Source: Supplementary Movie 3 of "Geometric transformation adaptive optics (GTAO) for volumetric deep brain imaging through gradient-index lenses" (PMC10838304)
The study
The authors image living mouse brain by two-photon microscopy through an implanted gradient-index (GRIN) lens, 0.5 mm in diameter and 1.5 pitch long. Such lenses suffer from astigmatism that grows away from the field centre. The authors test GTAO, a method designed to counter this by scanning the laser through a second GRIN lens with the beam profile rotated by 90 degrees.

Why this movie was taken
It compares in vivo calcium imaging of one plane without GTAO (left panel) and with GTAO (right panel). Neurons express GCaMP6s from an AAV with the Syn promoter (green, brighter when calcium rises). The two modes were recorded in alternate frames, 10 Hz in total and 5 Hz each, so both panels show the same field almost simultaneously. Labels give 101 mW power and 100 µm imaging depth. The field is about 326 µm wide; scale bar 20 µm. The printed clock runs from 0.0 to 299.6 s. The brain region is not stated, and no stimulus is stated for this movie.

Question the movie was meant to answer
How do neuronal cell bodies, dendrites and their calcium signals appear across the field in the two imaging modes?

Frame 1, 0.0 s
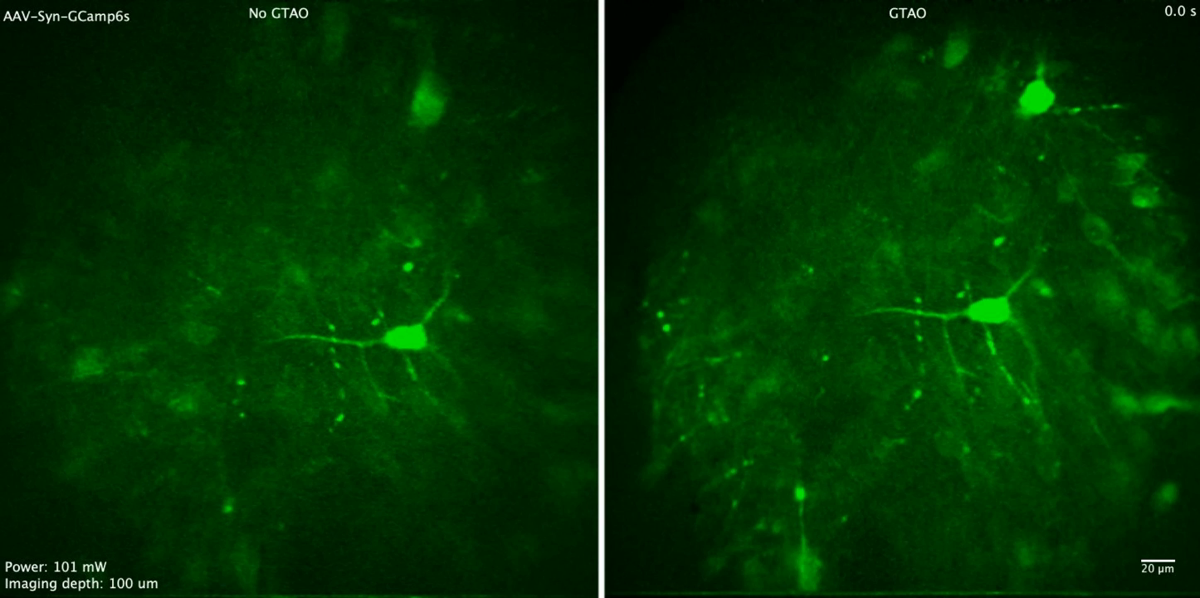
These are neurons in a living mouse brain, each reporting its own calcium through GCaMP6s, which fluoresces more when calcium binds its calmodulin domain. In neurons generally, spikes open voltage-gated calcium channels in the soma and dendrites, and synaptic input can add local calcium. Pumps then clear it, but GCaMP6s dims over about a second or more, so bursts of spikes merge into one slow transient. The recording asks which cells and processes can be followed this way across the field.

At the start, two neurons stand out against dim neighbours. The central one has a uniformly bright soma and several dendrites, one of them branching; beaded processes nearby could be varicose axons or thin dendrites. Both could be active, or simply have high expression or resting calcium; one frame cannot separate these. A fainter neuron to their side shows a darker centre, as expected when GCaMP6s stays out of the nucleus, and is probably healthy and quiet. The diffuse haze is probably neuropil plus out-of-focus cells.

The central neuron looks similar in both modes, whereas the upper neuron's beaded process and many peripheral puncta resolve clearly only with GTAO. Because the modes are nearly simultaneous, that difference is optical rather than a change in calcium.

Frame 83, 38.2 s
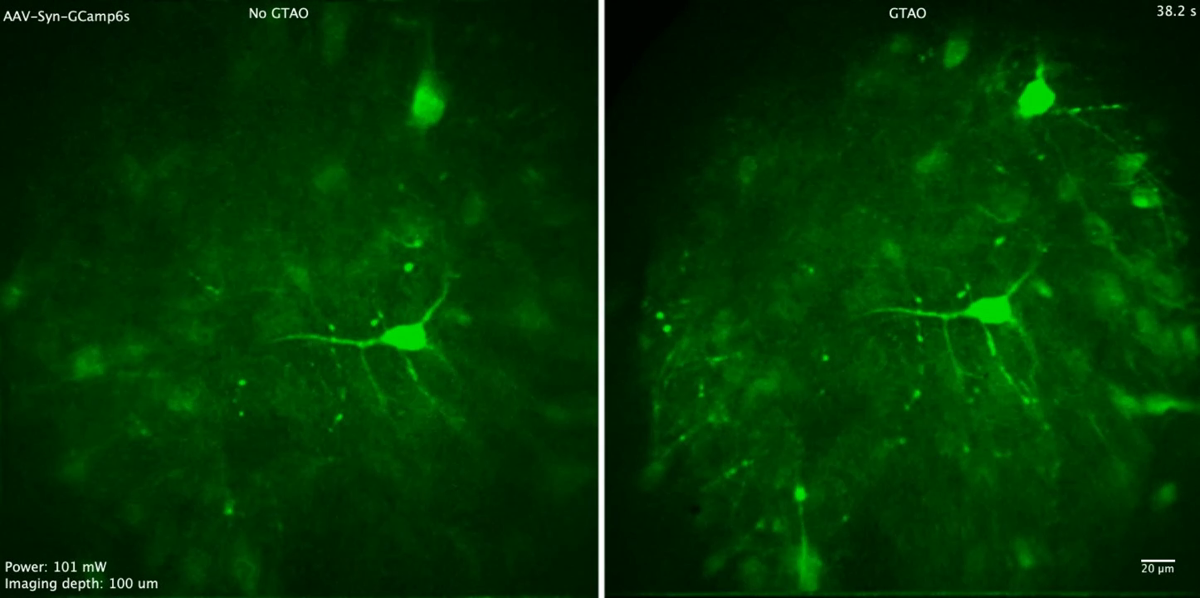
The central neuron goes through a rise in calcium that spreads across its dendrites, which suggests that part of its brightness is activity rather than expression alone. Its branches begin to strengthen near 11 s, then jump within about one second at 16.8 s: the side branch and the descending dendrite on the soma's far side roughly double their contrast over the surrounding tissue, and the main dendrite and the ascending dendrite rise with them. Several branches rising together is what spikes near the soma would produce as they propagate back into the dendrites and open calcium channels; synaptic input to one branch would more likely stay local. The side branch returns close to its earlier level by about 28 s. AAV-expressed GCaMP6s typically halves in about 0.5 to 2 s after activity ends (PMC4177405), so firing probably continued for several seconds. The soma is at display saturation and cannot be followed.

The middle descending process, a thin beaded line below the soma, does not brighten, so it may be an axon or belong to another cell. The crossing varicosities do not follow either. The rest of the tissue keeps its fine pattern through the jump, which argues against a depth shift, and both modes show the rise.

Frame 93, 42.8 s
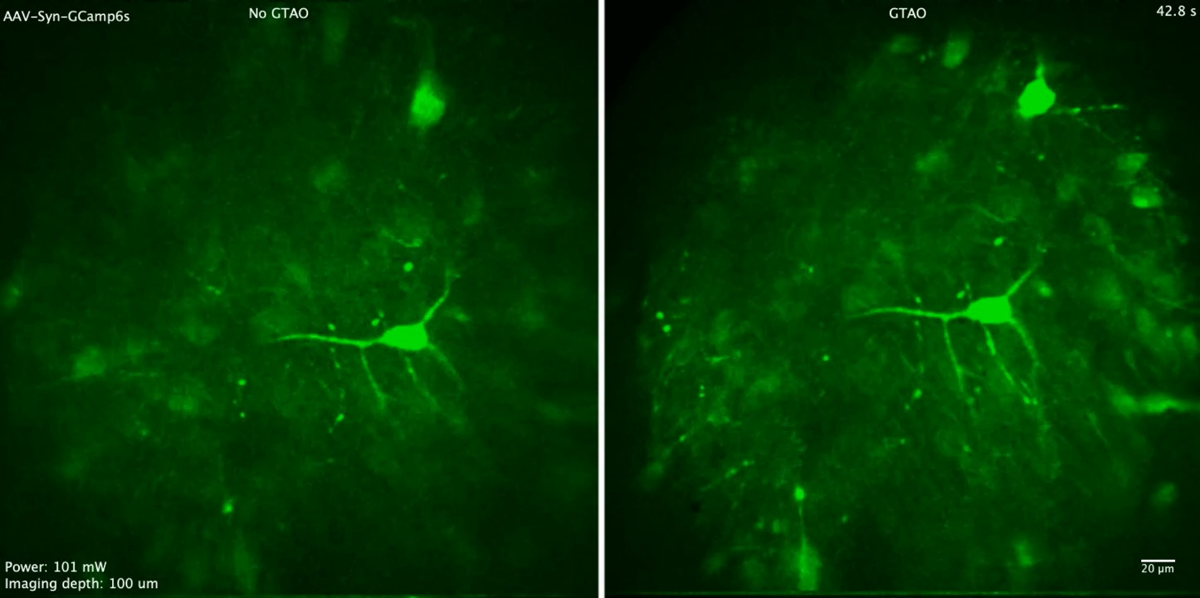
The central neuron's dendrites brighten again, probably because it has fired another burst and calcium has re-entered its branches. They are weak at 39.2 s and gain mainly between 41.0 and 42.8 s, when the main dendrite, the side branch descending from it and the descending dendrite on the soma's far side become thicker and more continuous in both modes. Several branches again change together, which fits back-propagating spikes better than input to a single branch, and the middle descending process is again little changed. A second rise soon after the earlier decline suggests intermittent firing.

A vague soma beside the tip of the main dendrite also begins to brighten, so the central neuron may not be firing alone. A small depth change cannot be excluded, because the curved process above the soma becomes easier to trace, but the fine pattern of the tissue changes no more from one moment to the next than it does in quiet periods. A calcium rise is therefore the better reading.

The upper neuron stays steady, though its saturated soma could hide small transients.

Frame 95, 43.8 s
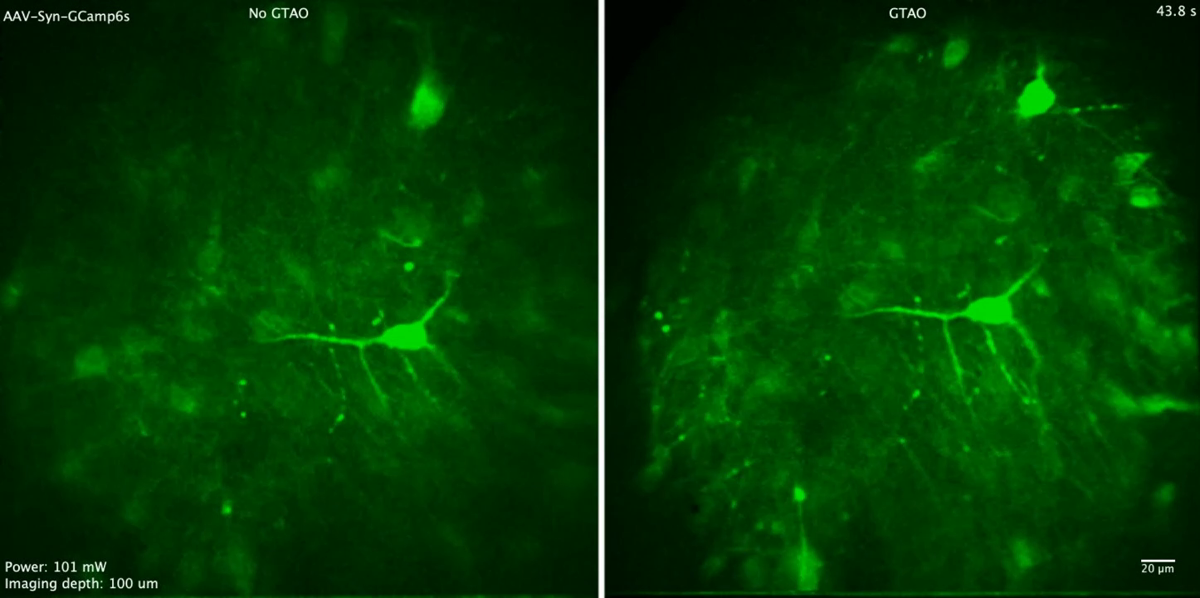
Activity spreads through the whole imaged tissue within about one second, while the central neuron keeps and adds to its raised calcium. Neuropil brightens by about a tenth across more than nine tenths of the field in both modes, and fine oblique processes beneath the central neuron's dendrites become traceable. A previously vague soma beside the tip of the main dendrite stands out, as does a dim spindle-shaped cell with a thin process farther out, which is clearest without GTAO. In cortex and other regions, neuropil signal pools calcium from many axons and dendrites, so a shared rise suggests synchronous input to the area. Its source cannot be identified here.

The central neuron's side branch brightens further and its main dendrite stays strong, so this cell probably takes part in the shared event rather than only carrying over its earlier calcium. Most structures keep their place and sharpness in both modes, which argues against a quick depth shift as the main cause. A small one remains possible, because some peripheral cells change outline and newly visible processes could have drifted into focus.

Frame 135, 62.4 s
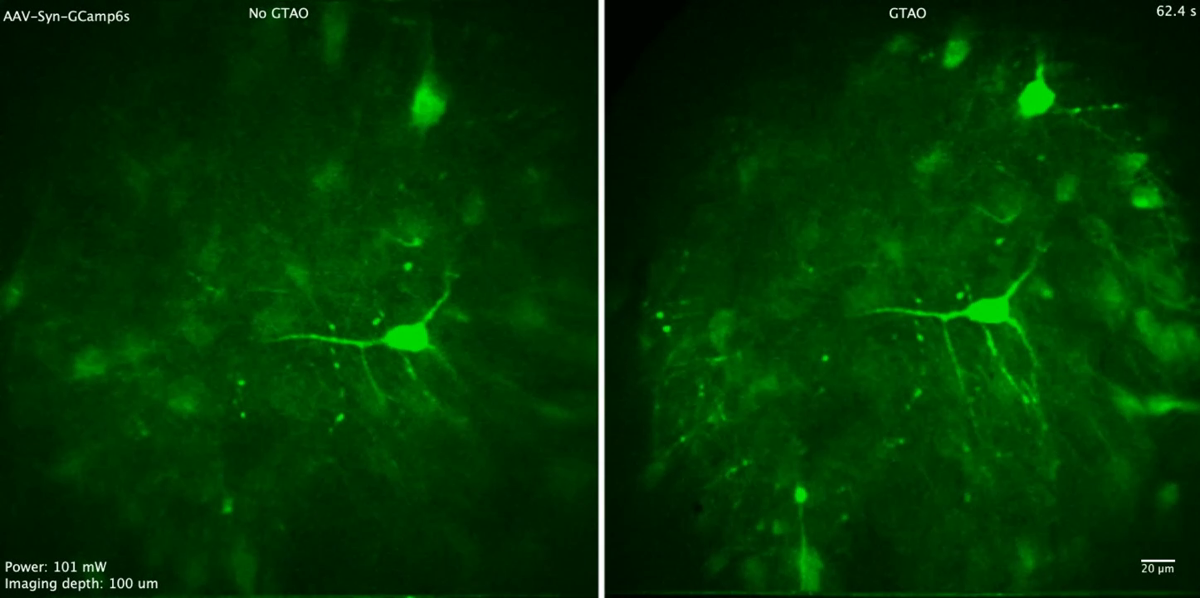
The burst of shared activity reaches its peak about a second into this interval and then subsides, probably as spiking and synaptic input fall and pumps clear the calcium. The neuropil, the soma beside the tip of the main dendrite, the spindle-shaped cell farther out and the central neuron's side branch all lose half of their extra signal within about 1 to 3 s of the peak. That common time suits GCaMP6s reporting cells that stop firing together, and the oblique processes fade without moving, which favours activity over a focus shift.

The return is not complete. The soma beside the dendrite's tip and the spindle-shaped cell stay somewhat brighter than before the event through 62.4 s, and the central neuron's main dendrite stays strong. GCaMP6s decay alone is too fast for that, so continued firing or raised resting calcium may contribute, but a small lasting change in depth would do the same. The central neuron's side branch wavers and is thinner again at 62.4 s.

A rounded soma farther out becomes clearer at 62.4 s with GTAO. New activity could explain it, but a depth drift is also possible.

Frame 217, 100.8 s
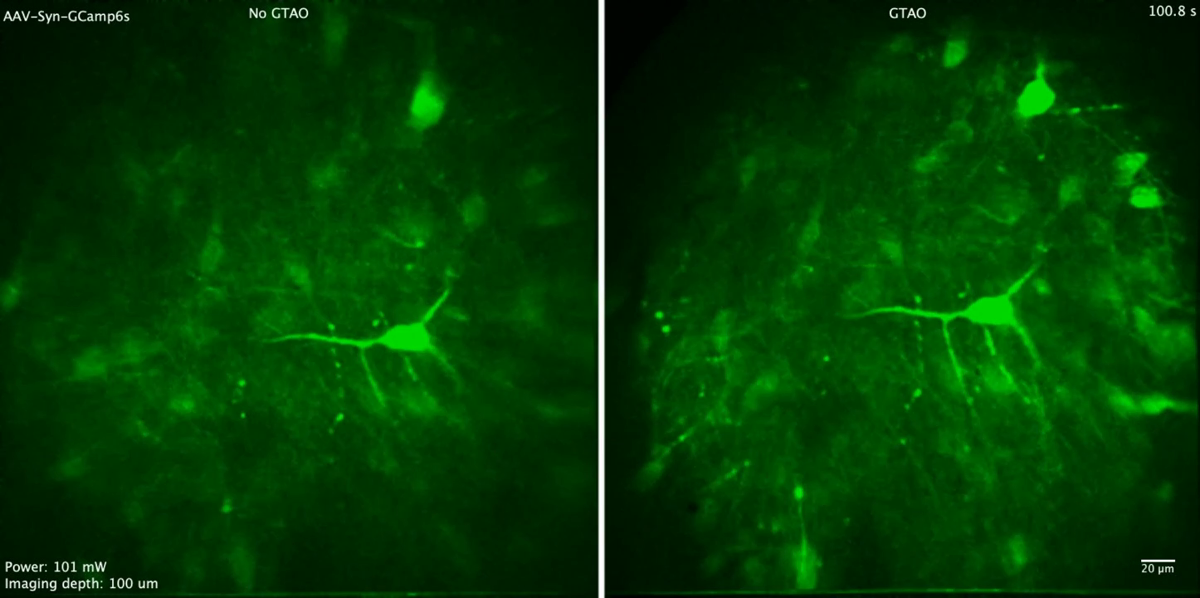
The tissue probably drifts slowly in depth here, while the central neuron goes through another rise in dendritic calcium. Its side branch, main dendrite and far descending dendrite begin to strengthen near 80 s, peak together at about 82 to 85 s in both modes and fall back by about 91 s, then strengthen again toward 100 s. The middle descending process does not follow them. Branches of one cell rising and falling together over about ten seconds fit bursts of back-propagating spikes better than drift, which should not return them to their earlier level. The neuropil shows only slight bumps near 69 and 85 s.

Slower changes elsewhere suit drift. The spindle-shaped cell beyond the main dendrite's tip gradually gains, as does a rounded soma farther out, and a dim soma near the upper neuron starts to appear from about 80 s. The bright punctum above the central soma weakens strongly with GTAO and less without it, as if the two modes were focused at slightly different depths. Diffuse bodies beneath the dendrites strengthen late, which either activity or drift could produce. The upper neuron stays saturated and shows no clear transient.

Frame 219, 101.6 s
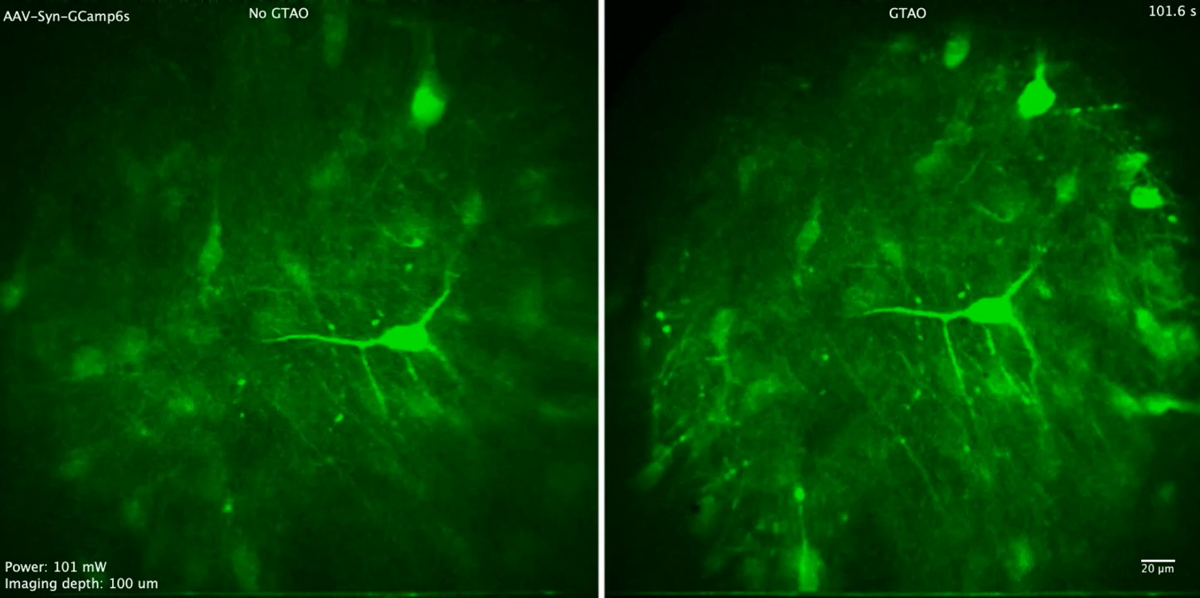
A second episode of shared activity probably begins here, together with a small, quick movement of the brain. Within 0.8 s the neuropil around the central neuron brightens, fine oblique processes beneath its dendrites become traceable, and the spindle-shaped cell brightens along its soma and thin processes in both modes. A dim soma beside the tip of the main dendrite also reappears. The pattern resembles the rise at 43.8 s and seems to involve some of the same cells, as recurring synchronous input would produce.

Calcium alone does not explain everything. The beaded process crossing the main dendrite loses much of its string of varicosities, while the descending dendrite farthest from the side branch becomes more continuous and shows a bend. These opposite changes fit a shift in depth, faster than the earlier slow drift. In awake mice, body movement can both displace the brain and accompany widespread activity, but behaviour is not shown here. The central soma is too bright to reveal whether it fired.

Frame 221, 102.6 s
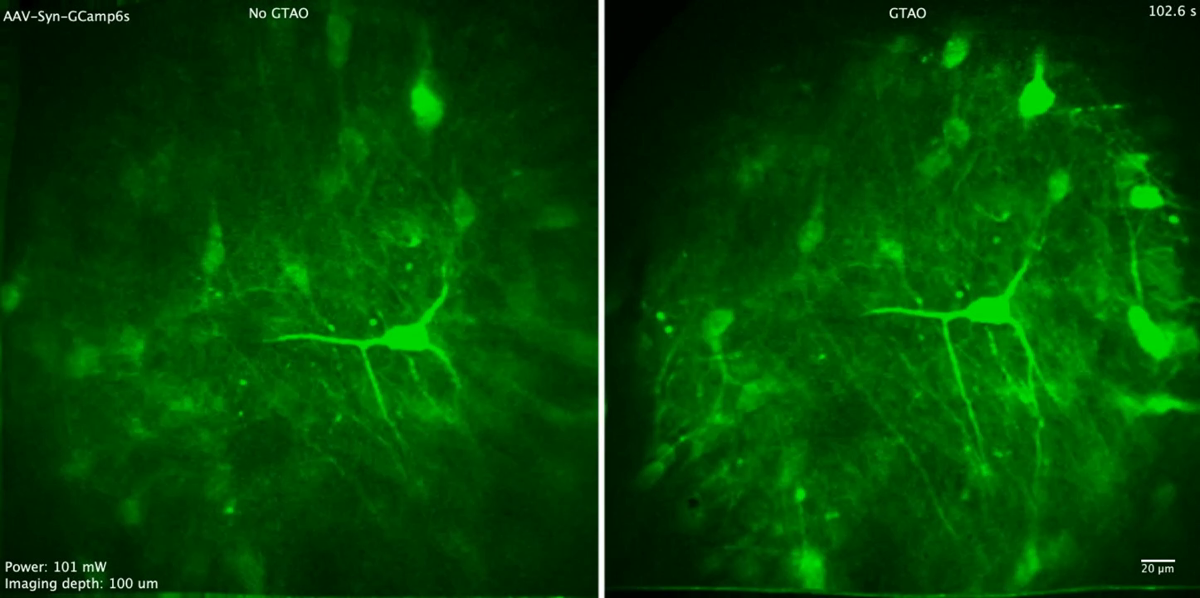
Probably the brain is still moving while the shared activity grows, so the plane now runs along more of the central neuron's dendrites. The side branch is traceable well beyond its earlier end, and the descending dendrite farthest from it forks, with one arm continuing far from the soma. Back-propagating calcium could brighten these branches, but the crossing varicosities and several puncta fade or vanish as other somata sharpen, which calcium alone would not produce.

The strongest change is in a peripheral neuron beyond the central soma. With GTAO, its blurred body becomes very bright within a second and a long, straight dendrite appears from it; without GTAO it remains haze. A burst of spikes could fill soma and dendrite with calcium this fast, but movement into focus would also do this. The neuropil and several dim cells brighten in both modes, still favouring some shared activity. Whether signals fade while structures stay sharp would help separate the two.

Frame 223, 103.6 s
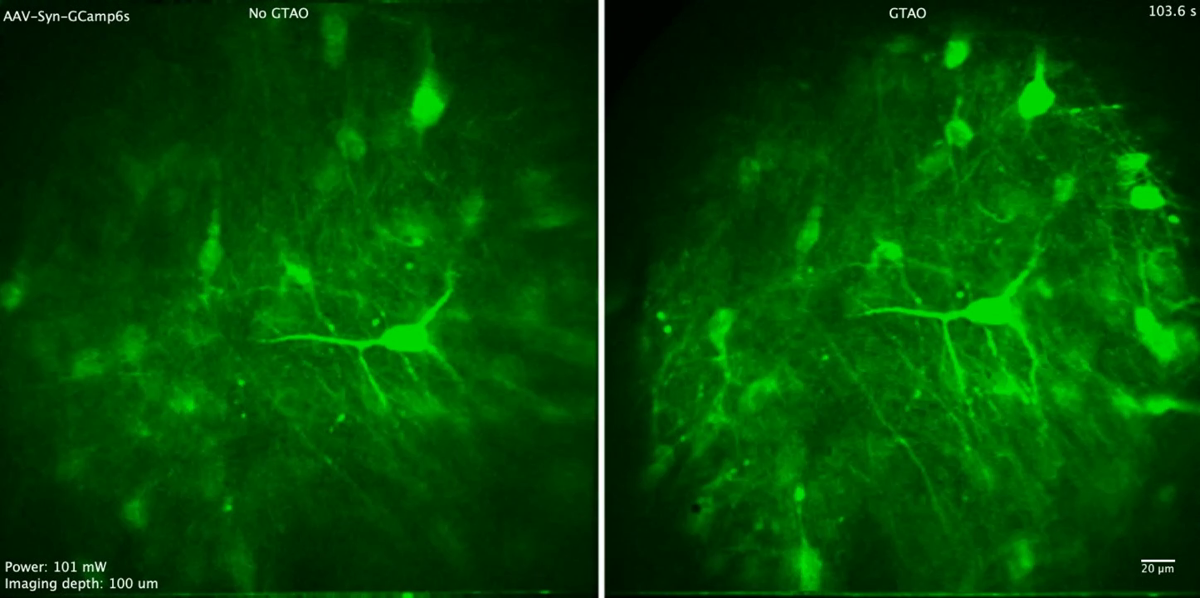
The shared activity probably reaches its height here while the brain shifts depth again, moving parts of the central neuron's dendrites out of the plane. Its side branch now ends about halfway along its previous length, in both modes, and the long arm of the forked descending dendrite is lost with GTAO. GCaMP6s normally dims too slowly to erase whole distal segments in a second while the segments nearer the soma stay bright, so this supports movement and means the long branches at 102.6 s were largely a matter of focus.

Meanwhile a second neuron, lying above the outer part of the main dendrite and distinct from the vague soma at its tip, becomes bright in both modes and shows a process descending toward the dendrite. The spindle-shaped cell brightens too, a long oblique process becomes more continuous, and the neuropil stands about a third above its level before the episode. Refocusing could reveal single structures, but not a gain over nearly the whole field, so calcium entry into many cells is the better reading for the shared part.

The peripheral neuron's straight dendrite fades while its soma stays bright, so movement probably contributed to its sudden appearance.

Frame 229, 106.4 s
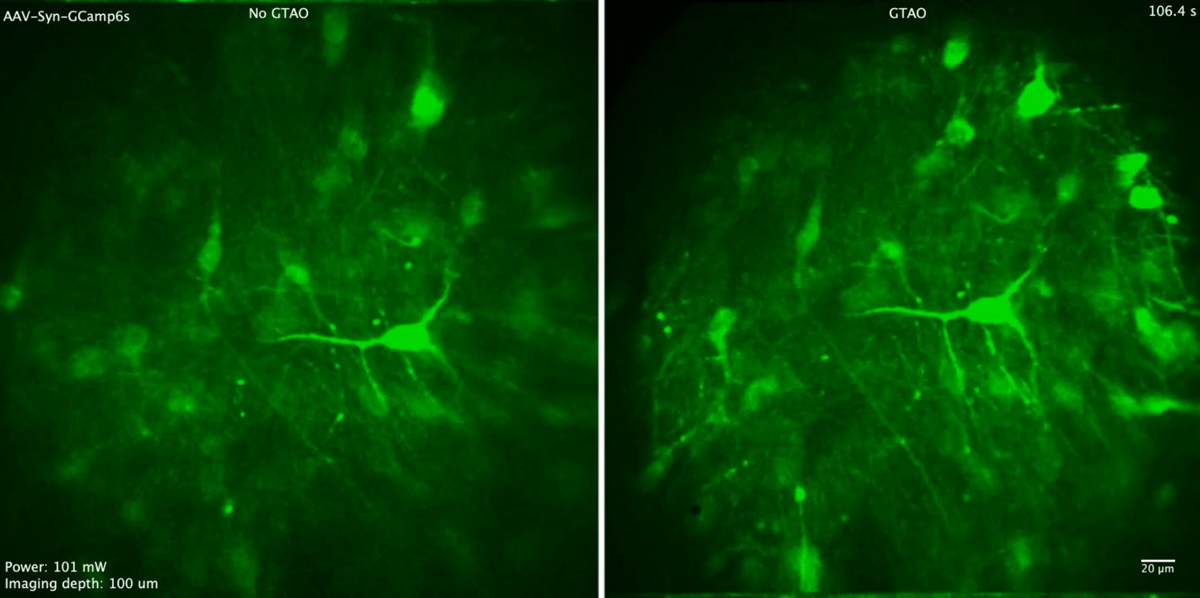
The shared calcium rise is now subsiding, probably as spiking and synaptic input fall and the cells pump calcium out. The neuropil around the central neuron is still raised at 104.4 s, then dims through 105.4 and 106.4 s in both modes. The neuron with the process descending toward the main dendrite fades too, but its outline and process stay recognisable. The long oblique process weakens along its course without moving. Signals fading while structures keep their place and sharpness was the test set earlier, and it favours calcium clearance here. The neuropil loses half its extra signal in about 2 to 3 s, which also suits GCaMP6s.

The central neuron's side branch and far descending dendrite dim in step with this, although they stay bright, so the neuron probably took part in the episode behind its saturated soma. Its main dendrite changes less, being closer to display saturation. A small depth shift persists: the middle descending process becomes traceable farther as a beaded line, and the curved process above the soma sharpens without GTAO, while their surroundings dim. The peripheral neuron's soma loses part of its bright area, which either cause could produce.

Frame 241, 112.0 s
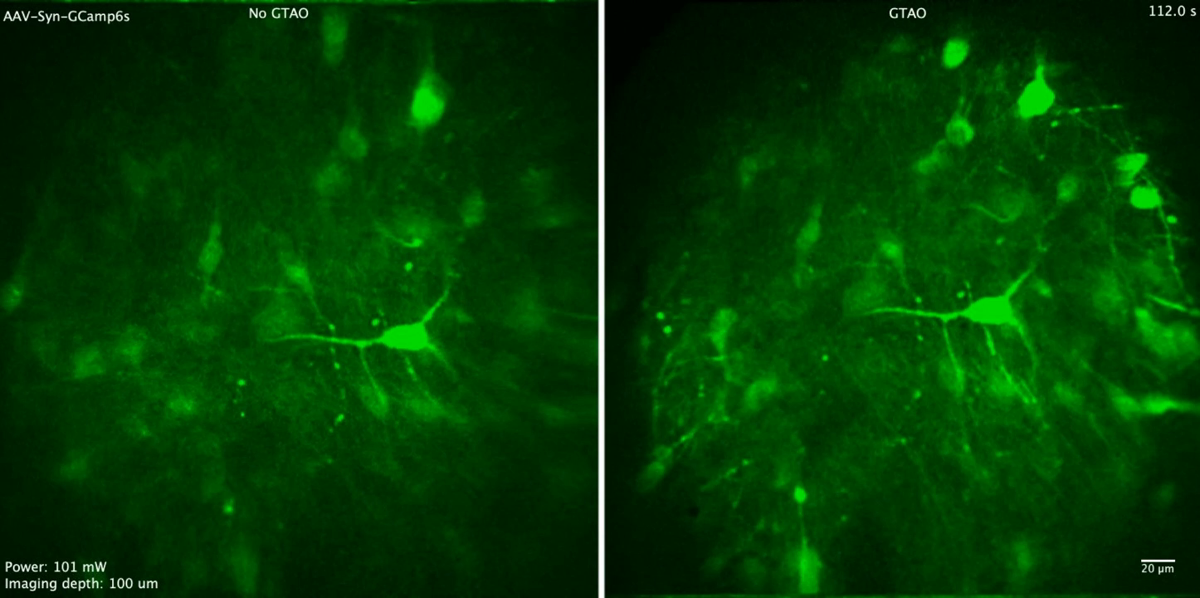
The shared activity has probably ended, and cells are clearing the last of its calcium while the tissue settles at a slightly different depth from before the episode. The neuropil dims a little further, as do the spindle-shaped cell and the neuron above the main dendrite. The long oblique process, best seen with GTAO, is still traceable at 108.2 s, fades through about 110 s and is almost lost by 112.0 s. A fade over several seconds fits calcium extrusion, but a slow depth change would also remove a thin process.

Other structures stay. A dark-centred soma near the upper neuron and the diffuse bodies beneath the central neuron's dendrites, dim before the episode, remain clear, and the bright pair of peripheral somata stay saturated with GTAO. Cells this persistent, after the neuropil has nearly recovered, suggest that the plane now cuts a new level rather than that they keep firing. With GTAO a beaded process below the bright pair also becomes more continuous.

The central neuron's soma and main dendrite stay bright, although the main dendrite's far tip and the side branch weaken. Brightness lasting beyond the episode suggests strong expression, raised resting calcium or continued firing.

